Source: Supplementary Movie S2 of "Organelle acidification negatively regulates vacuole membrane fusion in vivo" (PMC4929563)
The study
The authors image vacuoles in living budding yeast while acutely reducing V-ATPase proton pumping, either with a drug or by removing glucose, and compare wild type with mutants. Glucose shortage was already known to make the V1 sector of the pump come off the membrane sector V0.

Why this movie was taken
It is the carbon-source shift in wild-type cells (BY4741). Cells stained with FM4-64, a dye that labels the vacuole membrane (shown in grey), were held on a coated coverslip in a flow chamber. Glucose medium (YPD) was replaced by galactose medium (YPGal), under constant flow. Recording began about 10 min after the switch, to limit bleaching and light damage. Spinning-disk confocal stacks were taken every 12 s; the supplement says for 20 min, but this file has only 65 frames, so its exact span is uncertain. Single panel; no clock or scale bar in the frames seen.

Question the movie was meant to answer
Do the number, size and arrangement of vacuoles in each cell change after the switch from glucose to galactose, and if so how?

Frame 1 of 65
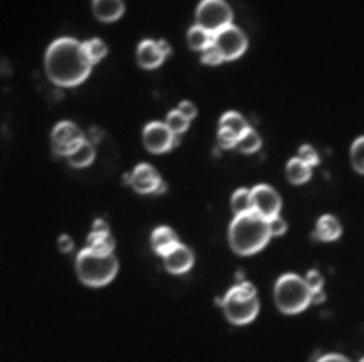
Each cluster of rings is probably the vacuole set of one budding yeast cell, with FM4-64 marking the membrane around each dark lumen; the cell surface is unstained, so cell and bud boundaries are inferred. The vacuole is yeast's acidic, lysosome-like store. In its membrane, the V0 sector carries protons inward while the cytosolic V1 sector hydrolyses ATP to drive it. Copy number reflects a balance between fission and homotypic fusion, in which Rab Ypt7 and the HOPS complex tether vacuoles and SNAREs merge them. Whether fusion needs the proton gradient, V0 itself or neither has been debated. Glucose loss, known to uncouple V1 from V0, lowers pumping without a drug, so the switch to galactose tests how that balance responds.

About 10 minutes into galactose, most cells hold several vacuoles: typically one to three large ones with smaller ones docked against them. The membrane signal is strongest where neighbours touch, as expected from two apposed bilayers, so these vacuoles are probably tethered but unfused. Rings inside rings are more likely vacuoles overlapping in depth than internal membranes. This is not a glucose baseline: the pump may already be inactive. In other live yeast, 20 minutes on galactose released V1 subunit C but left subunit B on the vacuole (PMC11066047). FM4-64 reports neither, and one frame cannot tell fission from stalled fusion.

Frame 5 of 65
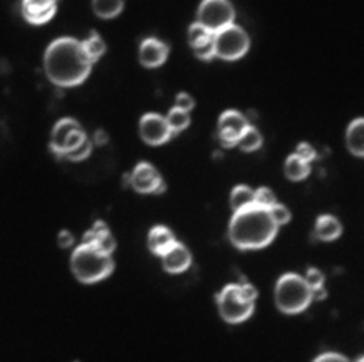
Vacuoles in one cell have probably fused, so the fusion machinery can apparently still work this long after glucose removal. In the four-vacuole cluster right of centre, the lower large vacuole first becomes angular while its upper neighbour increasingly overlaps it. Then, within one frame step (about 12 s), the upper large ring disappears, the lower vacuole becomes wider and rounder, and only a small vacuole remains where the upper one sat. The enlarged vacuole is roughly the size expected from pooling both lumens. Two fusing spheres leave surplus membrane, which may contribute to its thick bright border. The upper vacuole could instead have slid out of focus or shrunk, so this is a likely fusion rather than a certain one.

Elsewhere, most vacuole sets only rearrange: small vacuoles shift around larger ones but stay docked. Some small rings vanish in other cells, but a change of depth explains that equally well. One event shows no population trend, and pump activity remains unmeasured.

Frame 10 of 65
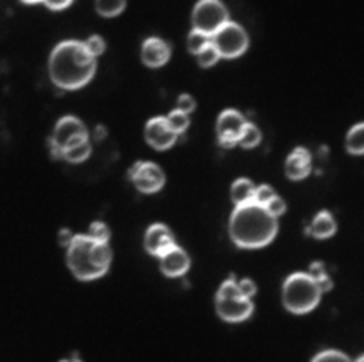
A second vacuole set has probably fused, so fusion continues on galactose. In the lower-left cluster, the large vacuole begins round beneath several small ones; between frames 6 and 7 (about 12 s) it becomes taller and angular, with fewer small rings on top. It then broadens over the next frames, as expected if a small neighbour merged and the combined membrane relaxed. One ring still overlaps it and others remain docked, so rotation in depth could explain part of this.

The earlier candidate keeps its enlarged, rounded form, which favours fusion over a passing focus change, while its three small neighbours shift but stay docked. Likewise, the upper four-vacuole cluster keeps all its members, so tethering does not lead promptly to fusion. In the central chain, the largest vacuole becomes pointed for two frames, then rounds up with no clear size gain: possibly brief pulling or an unseen merger. The lowest cluster now looks more lobed, which could be fission or overlap. No population-wide shift is clear yet.

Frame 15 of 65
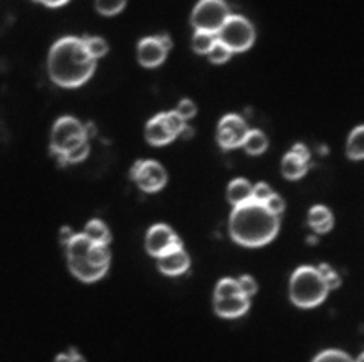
The vacuoles mainly rearrange over this interval, with no convincing new fusion, so the two earlier candidates do not mark the start of a rapid, cell-wide merger. In the uppermost small cell, a ring lying inside the main vacuole moves out to its edge as a separate docked vacuole. Near the centre, one vacuole swings across its neighbour and then clear of it, while in the adjacent chain the middle vacuole slides over the largest. This mobility supports overlap in depth, and suggests that contacts can slide while holding the set together, probably through Ypt7 and HOPS.

The four-vacuole cluster and the large vacuole with three small neighbours both keep all members, so membrane contact still does not guarantee fusion. In the lower-left set, the large vacuole becomes narrower and an overlapping ring persists, making the earlier fusion call less secure. The lowest cluster now shows two lobes across a dim boundary; without a tracked pinch, docking or overlap is as likely as fission.

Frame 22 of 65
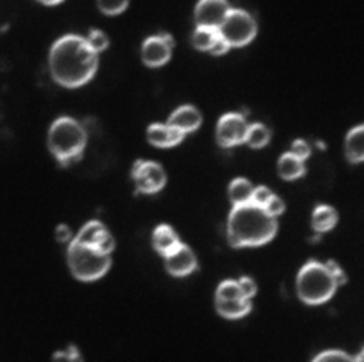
Fusion has probably resumed in the central chain. Its small outer vacuole and the middle one line up end to end, then within about one frame step (frames 20 to 21) a single elongated vacuole replaces both, larger than either. Two docked spheres joined at a widening pore would briefly give this oval shape. The previously largest member stays separate, so neighbours in one cell do not all fuse at once.

In the set at mid-left, the lower overlapping ring shrinks at frames 18 to 19 and is gone by frame 20, leaving one rounder vacuole with small fragments at its base. Fusion fits, but the size gain is slight and the ring may have slipped out of depth. The lower-left set reshuffles too much to count, but at frame 22 it loses its left-hand waist: the large lower vacuole and the one above it now share a smooth left edge, with a thick bright membrane band between them. That is a wide contact, or the start of a merger.

The vacuole with three small neighbours still keeps them all, but its free side flattens and gains a corner. This suggests slack membrane being pulled or pressed, possibly by a cytosolic contact; the cause is not visible. Candidate fusions now outnumber clear fissions, of which there are none.

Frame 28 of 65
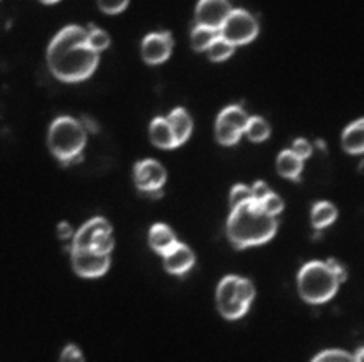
The lower-left set has probably completed a fusion, while most other sets only pivot and fold. At frames 22 to 23 its bright contact band reaches across to the left border; by frames 25 to 27 the band has come away from that border and the left contour is a smooth oval. This is what merging around the rim of a contact would leave: one lumen with the old contact membrane inside. A right-hand vacuole still overlaps it or stays docked, and depth could hide a remaining attachment.

In the central chain, the elongated vacuole and its neighbour swing from end to end to side by side; their dividing membrane nearly disappears around frames 26 to 27, then is clear again at frame 28. That favours overlap in depth over fusion, while the continued count of two supports the earlier merger. In a small far-right vacuole, the bar that crossed it fades by about frame 26: possible fusion, or a pair turning.

In the large vacuole at upper left, an internal membrane arc lengthens inward from beside its small docked neighbour. A membrane infold, a bent lobe or an overlapping vacuole would all fit; fission needs a completed separation. The vacuole with three small neighbours rounds up, then regains its corner, so the deformation is reversible, as expected of slack membrane. The four-vacuole cluster loses no member.

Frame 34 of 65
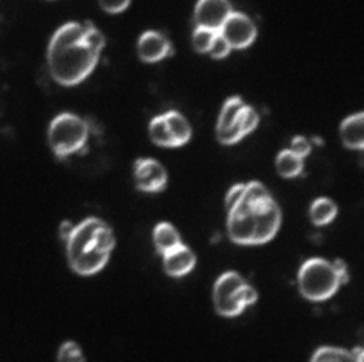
The vacuole that kept three small neighbours now changes quickly. Its right-hand neighbour flattens into the large outline at frame 33, and by frame 34 the middle one also lies within a smooth shared contour, while the left neighbour stays outside. Fusion after long docking would fit, and would mean that tethered vacuoles were waiting on a later step, perhaps SNARE pairing or pore opening. But bright loops remain inside, so one or both neighbours may simply overlap the large vacuole. Separately, a notch in its free lower border (frames 32 to 33) grows inward as a faint partition by frame 34. It rises away from the docking sites, so an infold is at least as likely as the neighbours' contact membrane.

The lower-left set gives the firmer case. The bright bar inside its oval lumen lengthens and turns at frames 31 to 34 while clear of the left border, as a cut-off membrane sheet would. In other work, yeast vacuoles fuse at a ring around their contact, and the encircled boundary membrane is released into the lumen (PMC6299085). Its right-hand vacuole still makes a notch in the outline, so not every member has joined.

The upper-left arc shifts but stays incomplete, and the bilobed chain member never separates, so neither supports fission. The four-vacuole cluster still holds all its members, so fusion remains uneven between cells.

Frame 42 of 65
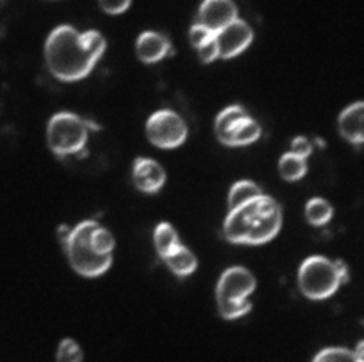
Membrane inside the large vacuole with the absorbed neighbours is being remodelled, but its fusion is not yet proved. The partition that rose from its lower border is complete at frames 35 to 38, then breaks up at about frame 39, leaving a notch at its foot, one outline and bright spots inside. It had formed within a lumen that was open a few frames earlier, so an infold that pinched off or withdrew fits as well as contact membrane cut loose by fusion. The loops above it predate its loss, and one neighbour stays docked.

In the two-vacuole central chain, the dividing membrane disappears at frame 35 as the set becomes round. It returns as a full-height line at frame 40, breaks up at 41 and is gone at 42, while the outline barely changes. A flat membrane turning between edge-on and face-on would do this. It could be a loose sheet in a merged lumen or the contact of an unfused pair rolling over, so the fusion call stays open.

At upper left, the small docked neighbour is distinct until frame 37 and lies within a shared contour by frames 38 to 39, with a bright fold inside: a probable fusion. The vacuole then becomes deeply indented, its lumen apparently continuous into the side lobe. The lowest central one curls similarly. Neither separates, so both probably have surplus membrane that bends. The four-vacuole cluster still holds every member.

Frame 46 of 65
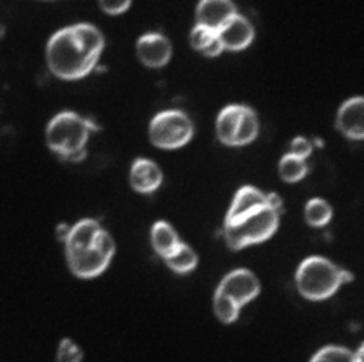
The docked membranes of several vacuole sets are spreading into wide, flat contacts, a stage that precedes fusion or accompanies it. Many cells change shape together between frames 42 and 43, so time may be missing or the focus may have moved there, and changes across that step cannot be timed. In the set that had drawn in its small neighbours, the remaining upper vacuole flattens against the large one: a thick, bright band forms at frame 44, and by frame 46 the left outline runs almost straight across both. One frame of a band cannot show whether its edges still seal two lumens. The loops inside the large vacuole give way to a small ring at its shoulder by frame 43, so some were probably an overlapping vacuole rather than released membrane.

In the pair just above, the cleft between lobes disappears by frame 45, leaving one round outline with a thin partition. This fits rim fusion in progress, or very tight docking. The lower-left set loses the notch beside its right-hand vacuole between frames 45 and 46; the contour becomes continuous and a bright bar is left inside, so this last large neighbour has probably fused too.

The upper-left vacuole closes its indentation but keeps an internal fold, consistent with flexible surplus membrane. The lowest central one now shows a small lower compartment across a membrane: possible fission, or its curled lobe seen from another angle. The four-vacuole cluster remains unfused.

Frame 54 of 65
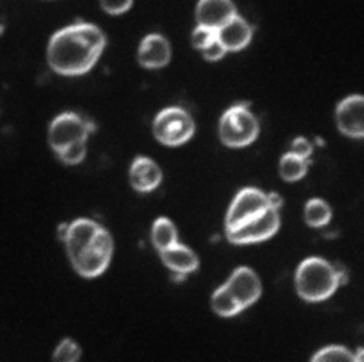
Fusion has now probably finished in the pair just above the set with the thick band, and the intermediate steps can be followed. Its partition spans the round vacuole at frame 46, weakens at 47, loses its lower attachment by 48, then shifts inside one lumen as a bright stub. This fits rim fusion: the membranes merge around the contact edge, and the flat boundary membrane is cut loose into the lumen. The stub often still seems tethered to the upper rim.

The neighbouring set, the former central chain, shows a bar at frames 50 to 52, little at 53 and a compact bright spot at 54, all inside an unchanged round outline. A released membrane sheet tumbling through focus would look like this, so fusion there gains support.

The thick band may also be loose already. It shortens by about a quarter between frames 46 and 51, drawing in from both borders, lengthens again, and tilts by about 10 degrees between 53 and 54 while the smooth outer contour barely turns. Its left end meets the border at 53, so a sealed contact is not excluded.

In the lowest central vacuole, the membrane between the lobes shortens from about frame 47 to a stub on one side, so the lobes share a lumen, which argues against fission. At mid-left, a second vacuole slides out beneath the first by frames 49 to 54; it had probably only been hidden in depth, so the earlier fusion call there weakens. The four-vacuole cluster remains unfused.

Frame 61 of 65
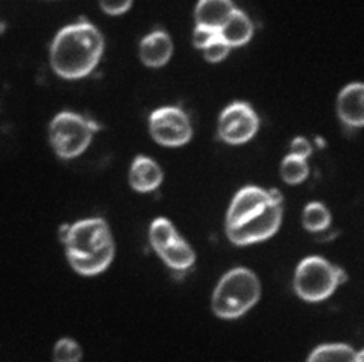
Membrane left inside merged vacuoles is coming free of their borders in several cells. In the set with the thick band, the band keeps changing tilt within a nearly constant outline, pulls away from the left border at frame 59, and at frame 61 is short and clear of the border at both ends, as it briefly was around frame 51. This supports a two-bilayer sheet cut loose around the contact rim. When it first came free cannot be fixed, because its ends have repeatedly approached and left the border.

The lowest central vacuole loses its waist by about frame 55, and the stub projecting from its border detaches into a bright spot in one oval lumen by frames 60 to 61. Its two lobes already shared a lumen, so this looks like the end of a merger or the unfolding of a bent vacuole, not fission. The upper-left vacuole's internal fold likewise shrinks to a small spot.

The two-vacuole chain between the lower-left and lowest central sets keeps a slight waist until frame 57, then becomes a smooth rod. A bright membrane spot stays midway, so its contact has flattened but an open pore is not shown. The mid-left set also rounds into one outline from frame 55 with a partial partition inside: fusion is possible, but its lower vacuole could again have moved in depth.

The four-vacuole cluster still holds out, so timing varies between cells.

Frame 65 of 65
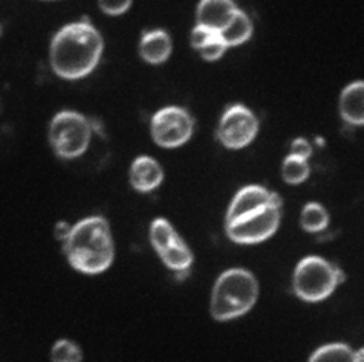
The merged vacuoles now carry loose membrane in their lumens, which strengthens the case for rim fusion. In the set with the thick band, the band pivots within an almost unchanged outline, steepening by about 10 degrees at frame 63 and swinging back to touch the left border at frame 64. A partition sealing two lumens could hardly swing like this, so it is probably a cut-off boundary sheet. In the two round vacuoles above, internal bars brighten, fade and reappear, as tumbling sheets would. The lower-left vacuole's bar fades by frame 64 and a bright patch returns at 65, while a small docked neighbour stays outside. The smooth lower rod keeps its bright midpoint, so an open pore there remains uncertain.

By the end, many cells hold fewer, larger vacuoles, though the four-vacuole cluster never fuses, and I saw no secure fission. Fusion therefore proceeds on galactose, probably with reduced pumping. In other work, vacuole fission needs the electrochemical potential made by the pump (PMC3562189), so continued fusion with little fission would fit. Evidence on fusion conflicts: V0 itself has been proposed to help, while a later yeast study found that acidification, not V0, was required (both reviewed in PMC4838861). This movie measures neither pumping nor a glucose control.

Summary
The yeast vacuole is an acidic store whose copy number reflects fission against homotypic fusion. Tethers hold vacuoles together, SNAREs pair and a pore opens. Assuming 12 s per frame, the file spans about 13 min, beginning roughly 10 min after the switch to galactose. Many cells change together between frames 42 and 43, so time may be missing there.

At first most cells held several docked vacuoles. Over the first 5-6 min these mainly slid and pivoted, with a few probable fusions (frames 5, 21 and 22-27). From about 6.5 min (frame 34) outlines merged and contacts flattened into broad partitions. Further probable fusions followed: at upper left near frame 38, in the lower-left set at frames 45-46 and in the pair above the thick band at frames 46-48. Membrane then moved or came loose inside single lumens to the end. By frame 65 many cells held one large, rounder vacuole, sometimes with a small neighbour. The upper four-vacuole cluster and the docked pair at far right stayed unfused. Lobes and infolds formed, but I saw no secure fission.

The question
Partly answered. Vacuoles became fewer and larger in many cells, and their arrangement changed from docked clusters to mostly rounder, single organelles. Of fourteen fully visible sets, six clearly simplified between frames 1 and 65, six more may have but overlap in depth makes their counts uncertain, and two did not. Frames 46-54 show the best-followed fusion; frames 44-65 show a flat contact band that came to swing inside one outline.

The cause is not established. There is no glucose or medium-exchange control, the first 10 min are missing, and pumping and V1 release were not measured. The result fits fusion continuing with reduced pumping, but does not show that reduced pumping drives it.

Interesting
1. Merged vacuoles retain mobile internal membrane (frames 25-34 in the lower-left set; 48-65 in several). This probably means rim fusion, which internalises the contact membrane; in other yeast work its transporters are then degraded (PMC6299085). Fairly confident; test with faster 3D imaging, a lumen dye and a tagged vacuolar membrane protein, following its degradation in wild type and protease mutants.

2. Docking can last long before fusion: the vacuole with three small neighbours kept them docked from frame 5 to 32, over 5 min. A step after docking may be limiting, perhaps SNARE pairing or pore opening. The thick band does not time this step, because its ends were already leaving the border by frame 51. Moderately confident in the delay, not its cause; test with labelled Ypt7, HOPS and SNAREs, and with conditional mutants.

3. Neighbouring cells differ: the four-vacuole cluster stays docked throughout while others fuse. Cell-cycle stage, age, metabolic state or viability could explain this. The difference is clear, its cause a guess; test by pairing vacuole imaging with viability, cytosolic pH and V1-localisation reporters, and by returning glucose.

